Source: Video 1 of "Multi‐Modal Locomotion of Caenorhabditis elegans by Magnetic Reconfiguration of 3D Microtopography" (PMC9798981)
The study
The authors place living C. elegans on arrays of PDMS/iron micropillars in buffer, change the pillars' shape and spacing with a magnetic field, and examine how worms move in these surroundings.

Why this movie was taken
It covers the starting condition, upright static pillars, alongside a pillar-free chamber. Worms are probably adult wild type (N2; about 1 mm long, 40-60 µm wide); the strain is not labelled in the frames seen, but the printed speeds match the wild-type values. Video microscopy, no fluorescence. Three panels: top left, barrier-free chamber; bottom left, narrow pathway along x (spacing about 50 µm); right, wide pathway along y (about 210 µm). Dark rectangles are pillars seen from above. The worm is nearly transparent, so the authors draw it as a white curve with a blue arrow for the head; red dashed arrows and 'Goal' are also added. Panels carry separate clocks, apparently seconds:milliseconds, and may play in turn. Speeds in body lengths/s and captions are the authors' printing. Scale bars 200 µm.

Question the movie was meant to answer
How does a worm move in open fluid, and how does it move in narrow and wide spaces between upright pillars?

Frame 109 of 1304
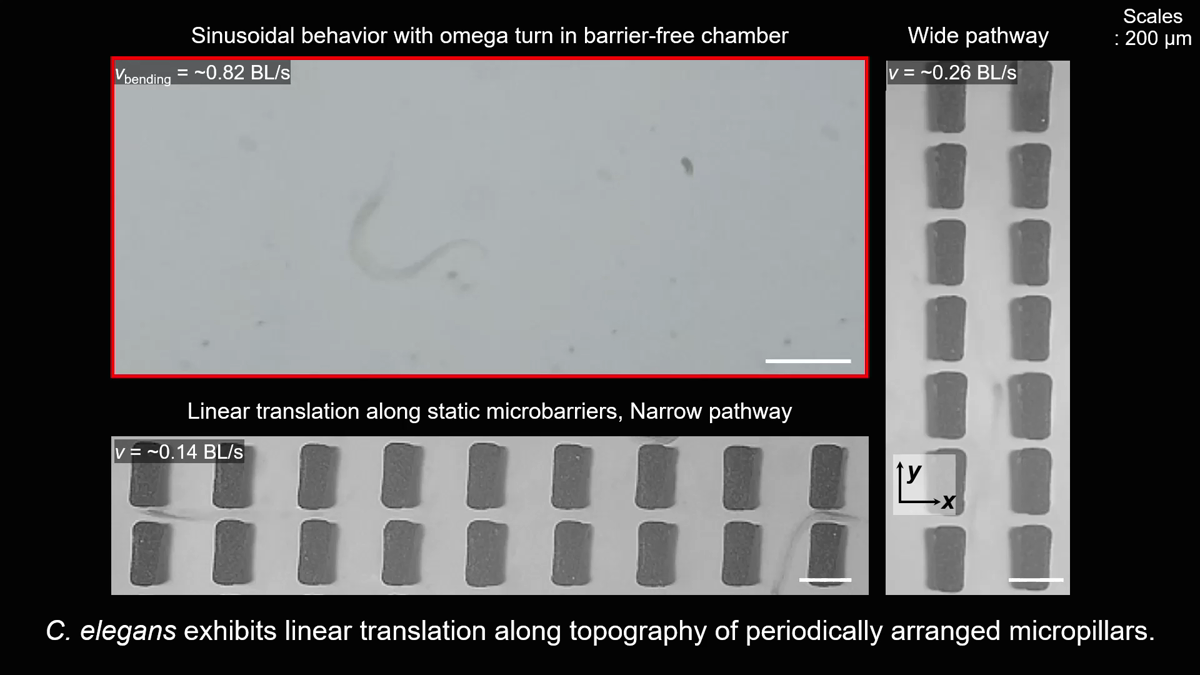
*C. elegans* is a muscular tube held stiff by internal pressure and a flexible cuticle, and it moves by bending. In its ventral and dorsal body-wall muscles, cholinergic motor neurons drive contraction on one side while GABAergic neurons relax the other. Stretch-sensitive feedback passes each bend to the next segment, so in forward movement waves run from head to tail. From other work, water gives little grip, so worms thrash with long, fast bends and slip, whereas solid contacts let the same wave push the body forward. The experiment tests how pillar spacing changes this conversion of bending into travel.

In the open chamber, the worm is caught in one deep bend with a shallower opposite curve at one end, the long-wavelength posture expected of swimming. Its visible arc is only about 0.5 mm, so it may be a younger animal, or its tapered ends may be too transparent to see. In the narrow lane, a nearly straight stretch of body lies between the rows, while what looks like a second worm curves around the last pillar. In the wide lane, a faint body probably lies alongside a pillar. One frame cannot show direction or speed, and heads are not yet marked.

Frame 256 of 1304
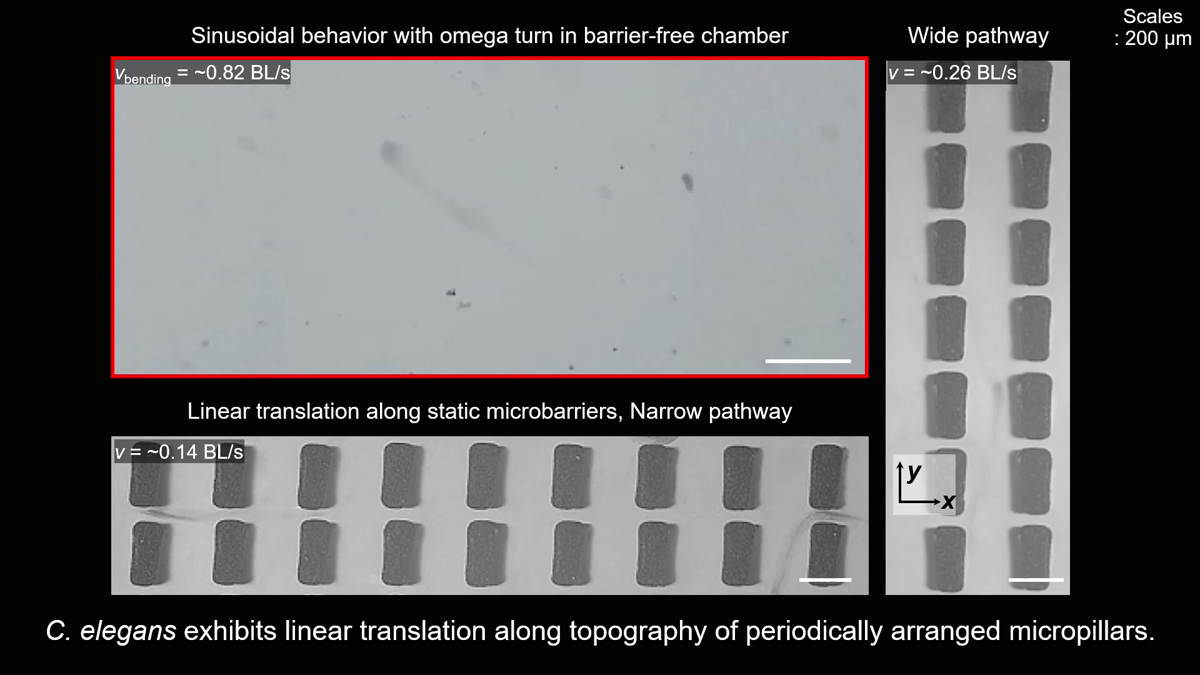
The worm in the open chamber opens its first curve, shortens into a compact knot, then unfolds it as a closed loop that the authors mark as an omega turn. On agar, SMD and RIV neurons, which are more active in ventral turns, control such turns (PMC11326294). Here the same circuit is plausible, but an exaggerated swimming bend could look similar.

A swimming bend gains support from what follows. The loop relaxes into a hook at one end of the body, the worm passes through an arch and an S, and then the opposite end curls almost as tightly before the body shortens again and stretches into the nearly straight posture seen now. Deep bends therefore recur, first near one end and then at the other.

The body looks short and compact before the loop, and now ends in a dark, blurred knob. Probably the worm has rolled, so its dorsoventral bending plane tilts toward the viewer and part of the curve is seen edge-on. Foreshortening may therefore also explain the short length I noted earlier. For all this bending, the worm shifts only about 0.15 mm, consistent with poor grip in fluid.

The pillar-lane worms are unchanged, most likely because those panels are paused.

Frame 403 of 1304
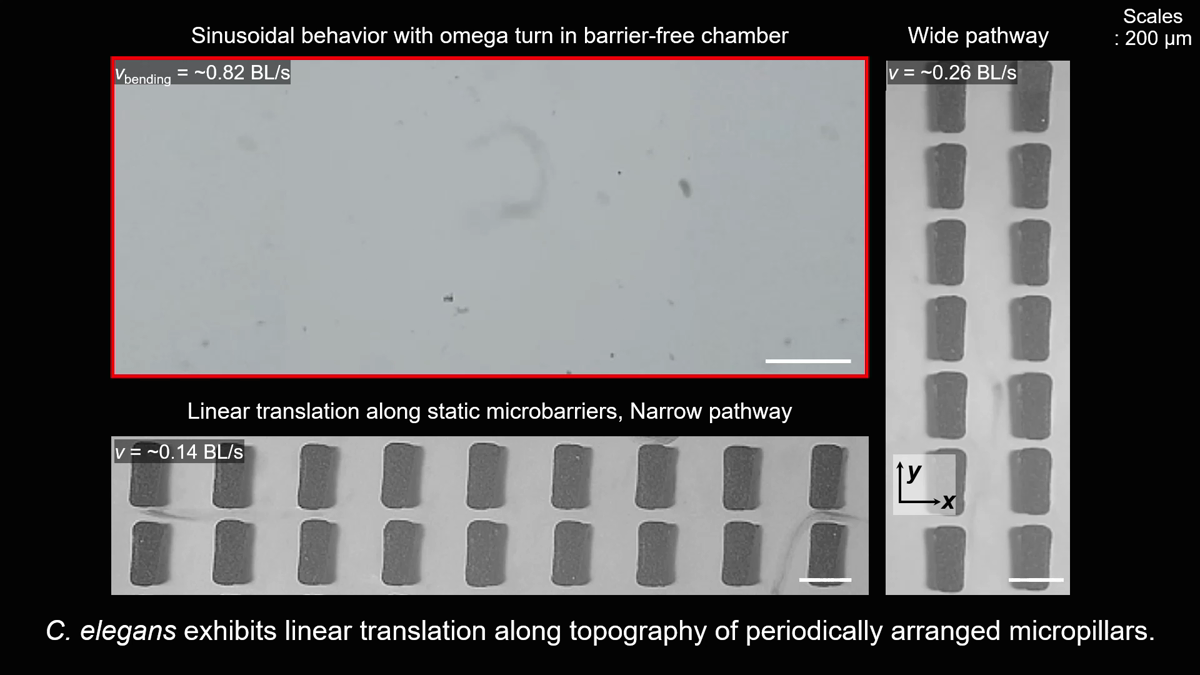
The worm keeps thrashing after its turn, and its bends travel along the body. Each begins at the darker, leading end and slides toward the other, as expected if head motor neurons start a bend and stretch feedback passes it rearward through dorsal and ventral body-wall muscle. In the clearest case the leading end curls, the curl becomes a U at midbody, and an opposite arch forms ahead of it and slides back in turn. This is travelling undulation rather than one prolonged omega turn, and it makes the leading end probably the head.

The thrashing produces some headway. The body's centre moves about 0.35 mm toward the leading end; then that end swings round through a deep arch and the worm heads off roughly at a right angle, without closing a loop. The reorientation leaves a net shift of only about 0.24 mm. The body is now a C facing the opposite way from the first.

The visible body reaches 0.55-0.6 mm in its most open double bends and shrinks to 0.25-0.4 mm in others, so tilt toward the viewer shortens many views. Even the longest falls below typical adult length; a younger worm or unseen tips would fit. The pillar-lane worms remain unchanged.

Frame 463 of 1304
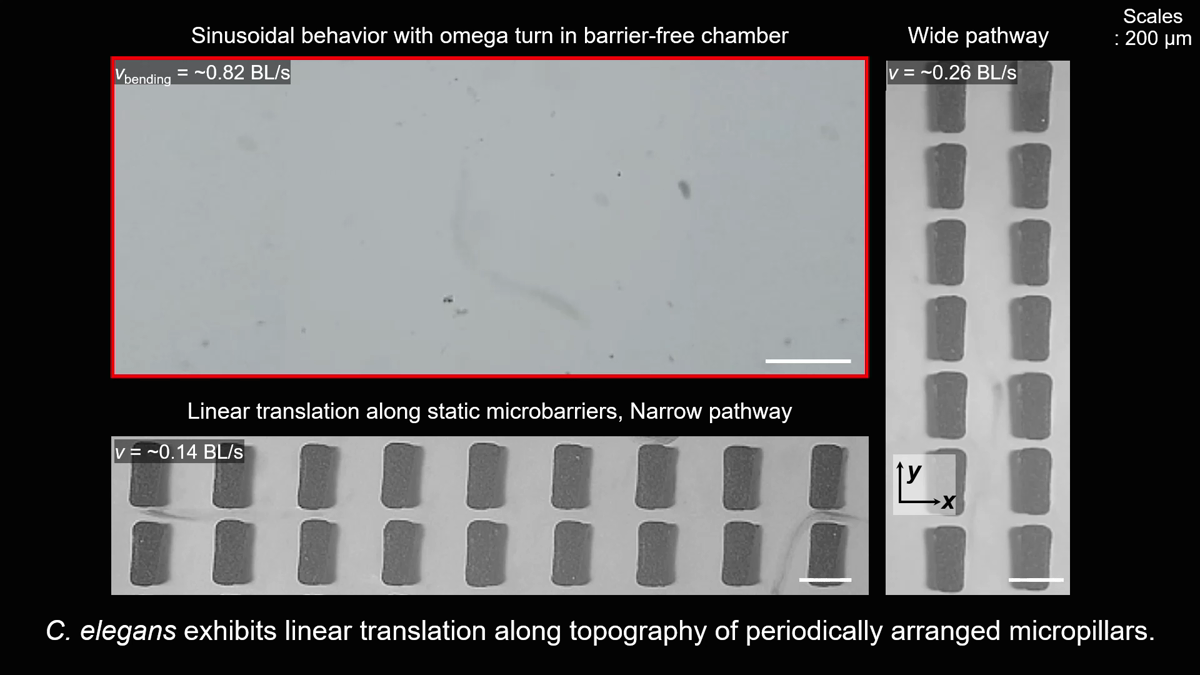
The open-chamber worm has settled into ordinary swimming, with dorsal and ventral muscle probably alternating in rhythm. Its C opens into a nearly straight, slightly double-curved body, then the leading end hooks one way and the other. A hook at that end deepens into a C as it slides back along the body, an opposite curve replaces it, and the body reverses once more to the open bend seen now. None of these bends closes into a loop, so the omega-like turn was a separate episode.

This thrashing produces directed travel: the body's centre advances about 0.25-0.3 mm toward its darker end, while nearby debris stays put. Unless the debris is stuck to the floor, that argues against bulk flow. Bends running backward from the leading end while the body moves forward are what a head-first swimmer should show, so that end is probably still the head. The body slips heavily all the same, advancing by only about half its visible length in this whole series of bends.

The visible body again reaches about 0.55-0.6 mm at its longest, which is below typical adult length. The pillar-lane worms do not move.

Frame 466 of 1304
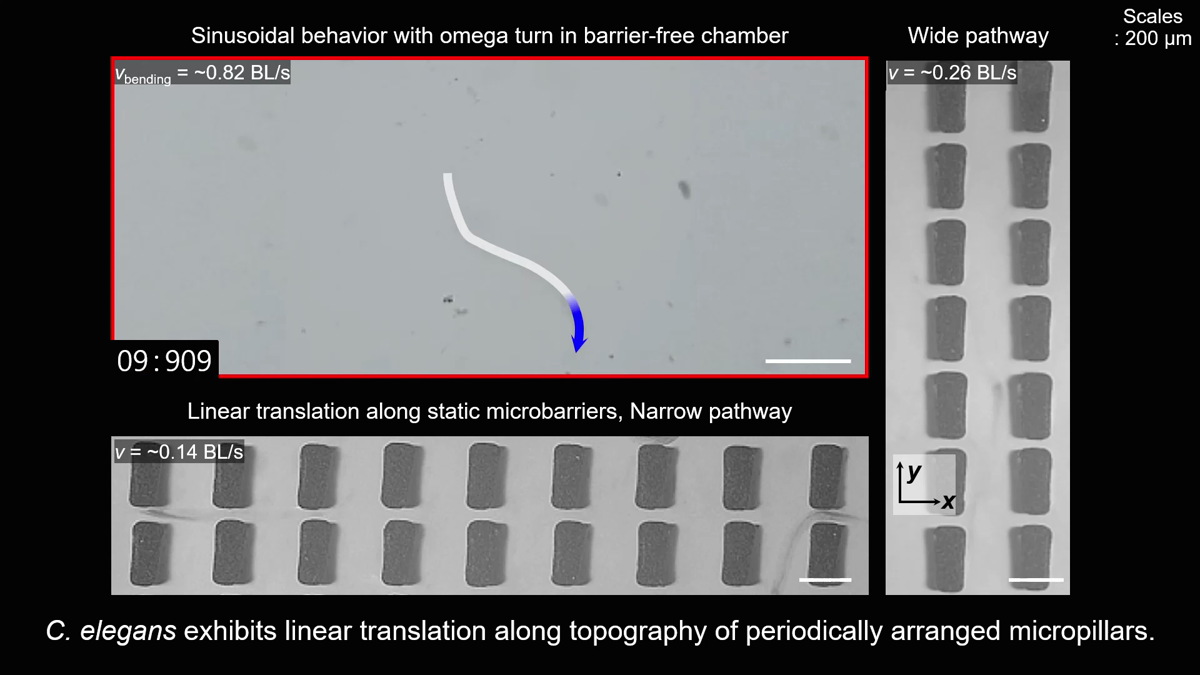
The worm in the open chamber is swimming head-first, with alternating bends along its body. The authors' tracing places the head at the end lying deeper into the chamber, which is the darker, leading end from which the recent bends have run backward. Forward swimming with head-to-tail waves is therefore supported by both the mark and the movement.

In the traced posture, the head bends opposite to the curve behind the midbody, whereas the body just before looked like one open bend. This would fit head and neck motor neurons starting a new bend, which stretch-sensitive feedback then passes rearward.

The clock, 9.909 s, matches the moving footage at about 30 frames/s once the still held on the omega turn is left out, so the swimming ran in real time. The worm bent at roughly 1-1.5 cycles/s, probably an underestimate where the body tilted, and in its last 2 s it advanced at about 0.13 mm/s. Wild-type worms about 0.9 mm long swim in bulk fluid at 1.5 Hz and about 0.12 mm/s (PMC2430527), so this is ordinary, inefficient swimming.

The drawn body is about 0.55-0.6 mm long; a smaller, younger animal remains likely, though the tracing may omit faint tips. The pillar-lane worms are unchanged.

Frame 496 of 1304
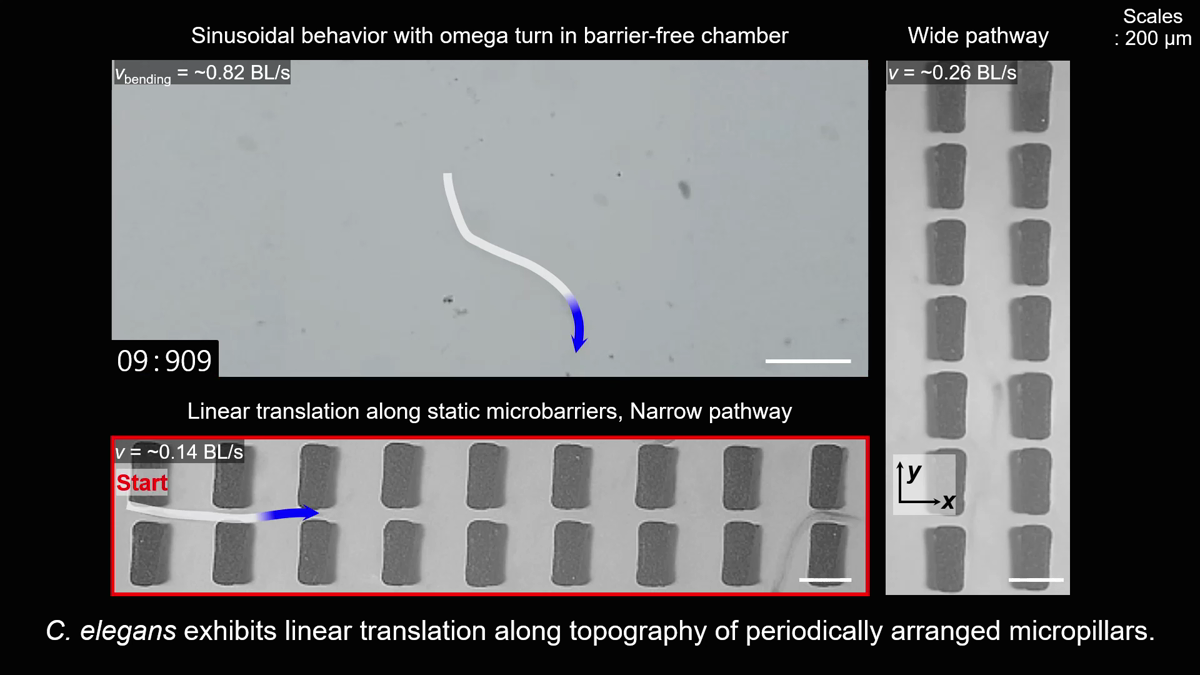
The worm in the narrow lane is set to travel head-first between the two pillar rows, its body held almost straight. The authors' tracing shows that the stretch I saw earlier was only its rear part. The body reaches from the first pillar pair to the third, about 0.7 mm, with the head pointing along the lane. That is longer than the open-chamber worm but still short for a full-grown adult.

The gap within each pair is about 50 µm, little more than a body width, so the pillars probably limit how far muscle contraction can swing the body there. The drawn body passes close to the first pillar of one row, the second of the opposite row and the third of the first row. If these are contacts, they could give a shallow travelling wave alternating solid points to push against, and touch receptor neurons or body-wall stretch feedback might adjust the bending.

No movement is visible yet, so this remains a prediction. The swimmer is paused, and the wide-lane worm is unchanged.

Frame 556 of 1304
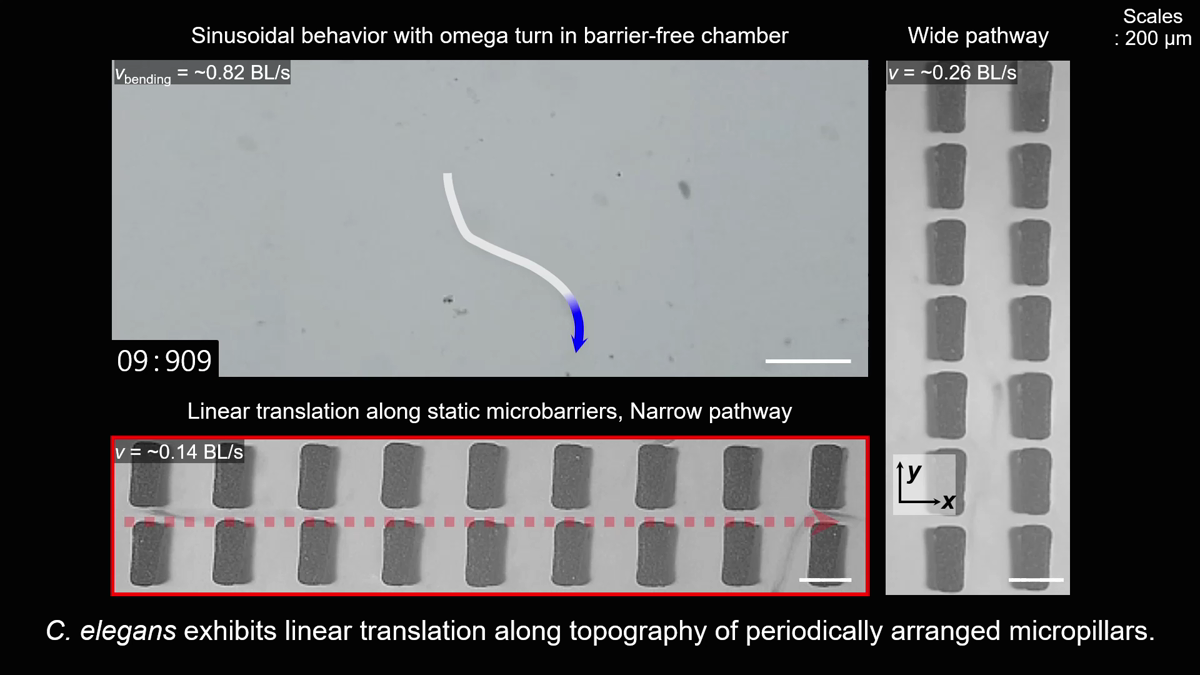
The worm in the narrow lane has not yet moved: with the tracing removed, its faint rear body still lies beside the first pillar pair, and the curved body at the last pillar is also unchanged. The authors' dashed arrow only announces the route, straight along the lane to the ninth pair, roughly 2.7 mm. The head already lies at the third pair, so it has about 2 mm to cover, nearly three traced body lengths. At the printed 0.14 BL/s, that would take about 20 s, or less if the real body is longer than the tracing.

The lane is not a closed tube. Gaps of about 150–200 µm between successive pillars of a row are several body widths across, so the head could leave sideways. A straight run would therefore mean that the worm keeps its head bends shallow or that each pillar deflects the head back before it escapes. Touch receptor and head sensory neurons might contribute, but passive guidance of the stiff body could be enough. The other two worms remain unchanged.

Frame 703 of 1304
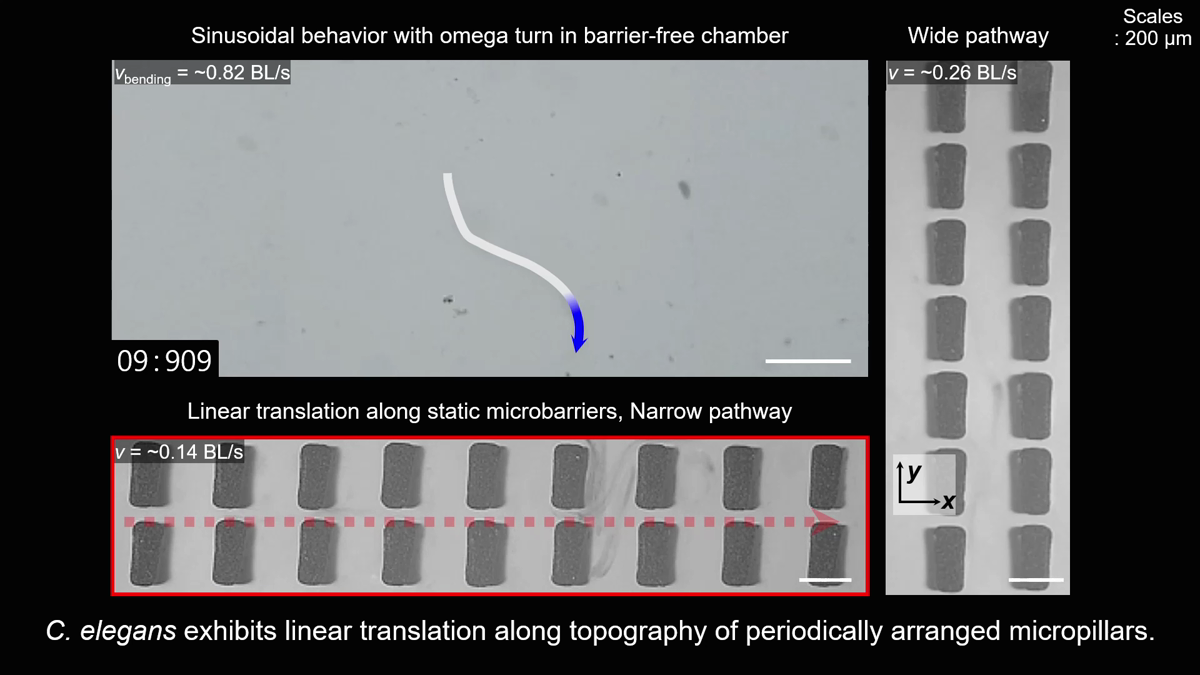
The worm in the narrow lane is undulating steadily, and after a delay it begins to travel. For roughly the first half of this interval its body stays between the first and third pairs while bending at about 1.8 cycles/s, if playback runs at 30 frames/s. Each bend appears first near the head and later toward the tail, with a wavelength of about 0.6 mm, so dorsal and ventral muscles are alternating in a normal forward wave. The trunk swings only within the width of the gap, and for several cycles the wave slips without moving the worm.

The whole body then advances about 0.3 mm, nearly one pillar spacing, and now lies from the second pair to beyond the third. The same wave thus sometimes produces travel and sometimes not. Grip on the pillars, or where the head happens to point, may make the difference, but no contact is resolved.

Other bodies show that a straight course is not forced. One curves around the eighth pillar, and others later lie across the lane between the sixth and seventh pairs, using the wider gaps within the rows. At least two bodies are visible at once there, so my single "second worm" was probably an undercount.

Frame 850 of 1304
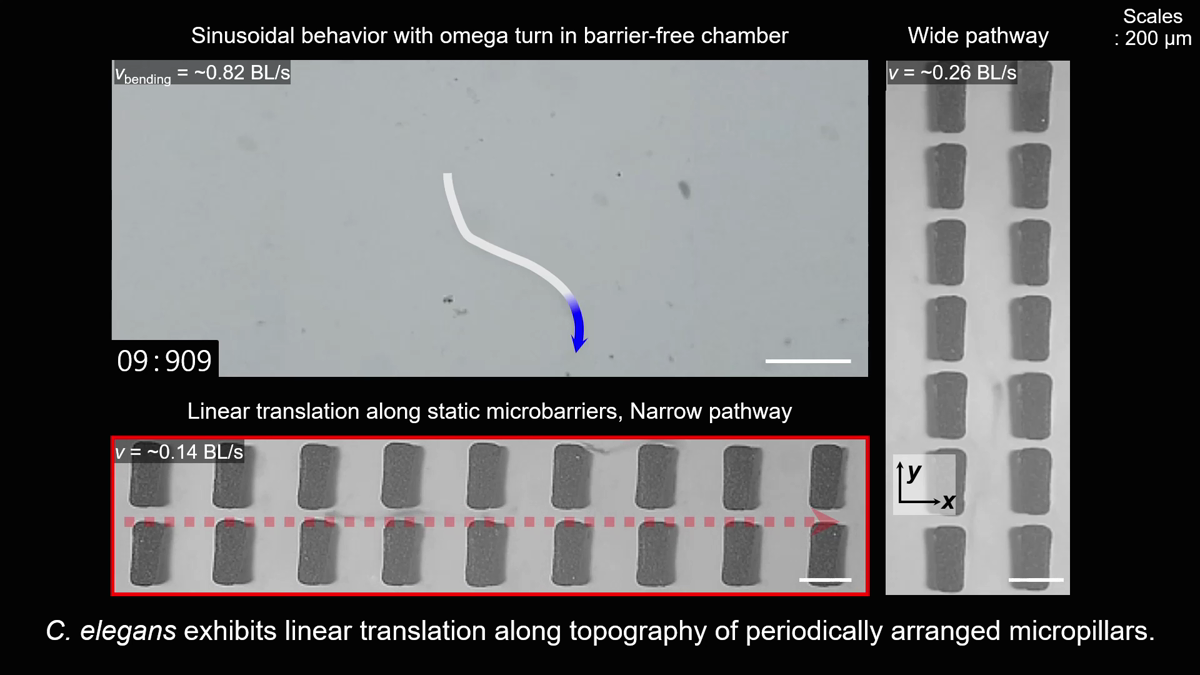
The worm in the narrow lane moves ahead, then stalls while still swimming. It first advances about 0.3 mm, nearly one pillar spacing, then its rear stays beside the third pair for about 3 s, with perhaps a few tens of micrometres of backward drift, before it starts forward again. The net gain is about 0.4 mm.

This is neither rest nor a true reversal. Throughout the stall the body keeps bending at about 1.8 cycles/s, and the bends still pass from head to tail, so the forward motor program probably keeps running. What changes is the head: about once per cycle it swings out of the lane into the side gap between the fourth and fifth pillars of one row, then comes back. The worm advances again after its head has entered the space between the fifth pair. The head probably misses the narrow entrance repeatedly while the trunk's shallow waves slip; lost grip is the other explanation.

Near the sixth and seventh pairs, bodies cross the lane, arch through the sixth pair's gap, curve on one side of the lane and then appear at the far edge of the other. These deep bends fit swimming-like thrashing in the wider gaps within each row. Fading bodies prevent me from tracking individuals, so this may not be one worm.

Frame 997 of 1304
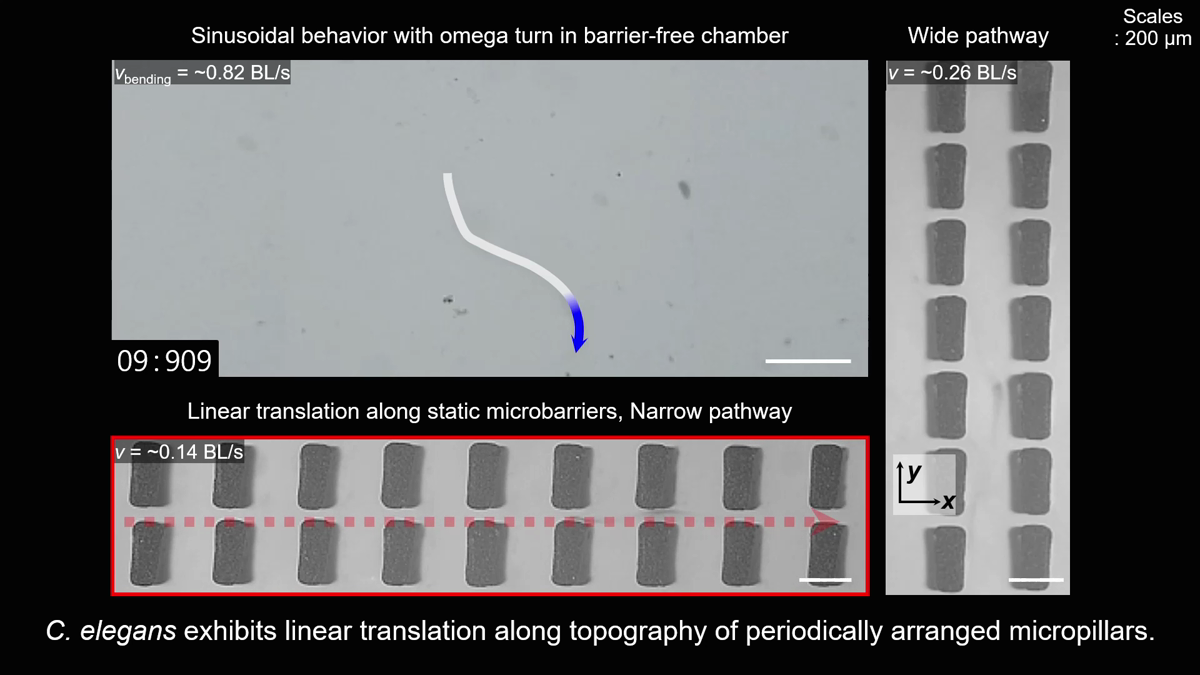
The worm in the narrow lane makes its longest uninterrupted run, about 1 mm in roughly 5 s, or 0.2 mm/s, head-first in the marked direction. Its visible body now lies from the sixth pair to about the eighth, more than one traced body length farther along.

The trunk keeps undulating at about 1.8 cycles/s inside the pillar gaps, so each cycle gains roughly 0.1 mm, only about a fifth of the wavelength measured earlier. The wave therefore still slips a great deal, and faster travel comes with no obvious change in its rhythm. That fits mechanical conditions, rather than the motor rhythm, setting the speed.

The course is straight overall but not passively so. In the gap between the seventh and eighth pairs the head swings out to one side, then to the other, then back to the first, and returns to the lane each time. Head bends thus probe the openings, while the trunk, still held between pillars behind, probably keeps the worm aimed along the lane.

A neighbour first lies across the wide gap between the seventh and eighth pairs; a body is then seen arching over the eighth and beyond it, and little is clear by the end. The open-chamber and wide-lane worms remain unchanged.

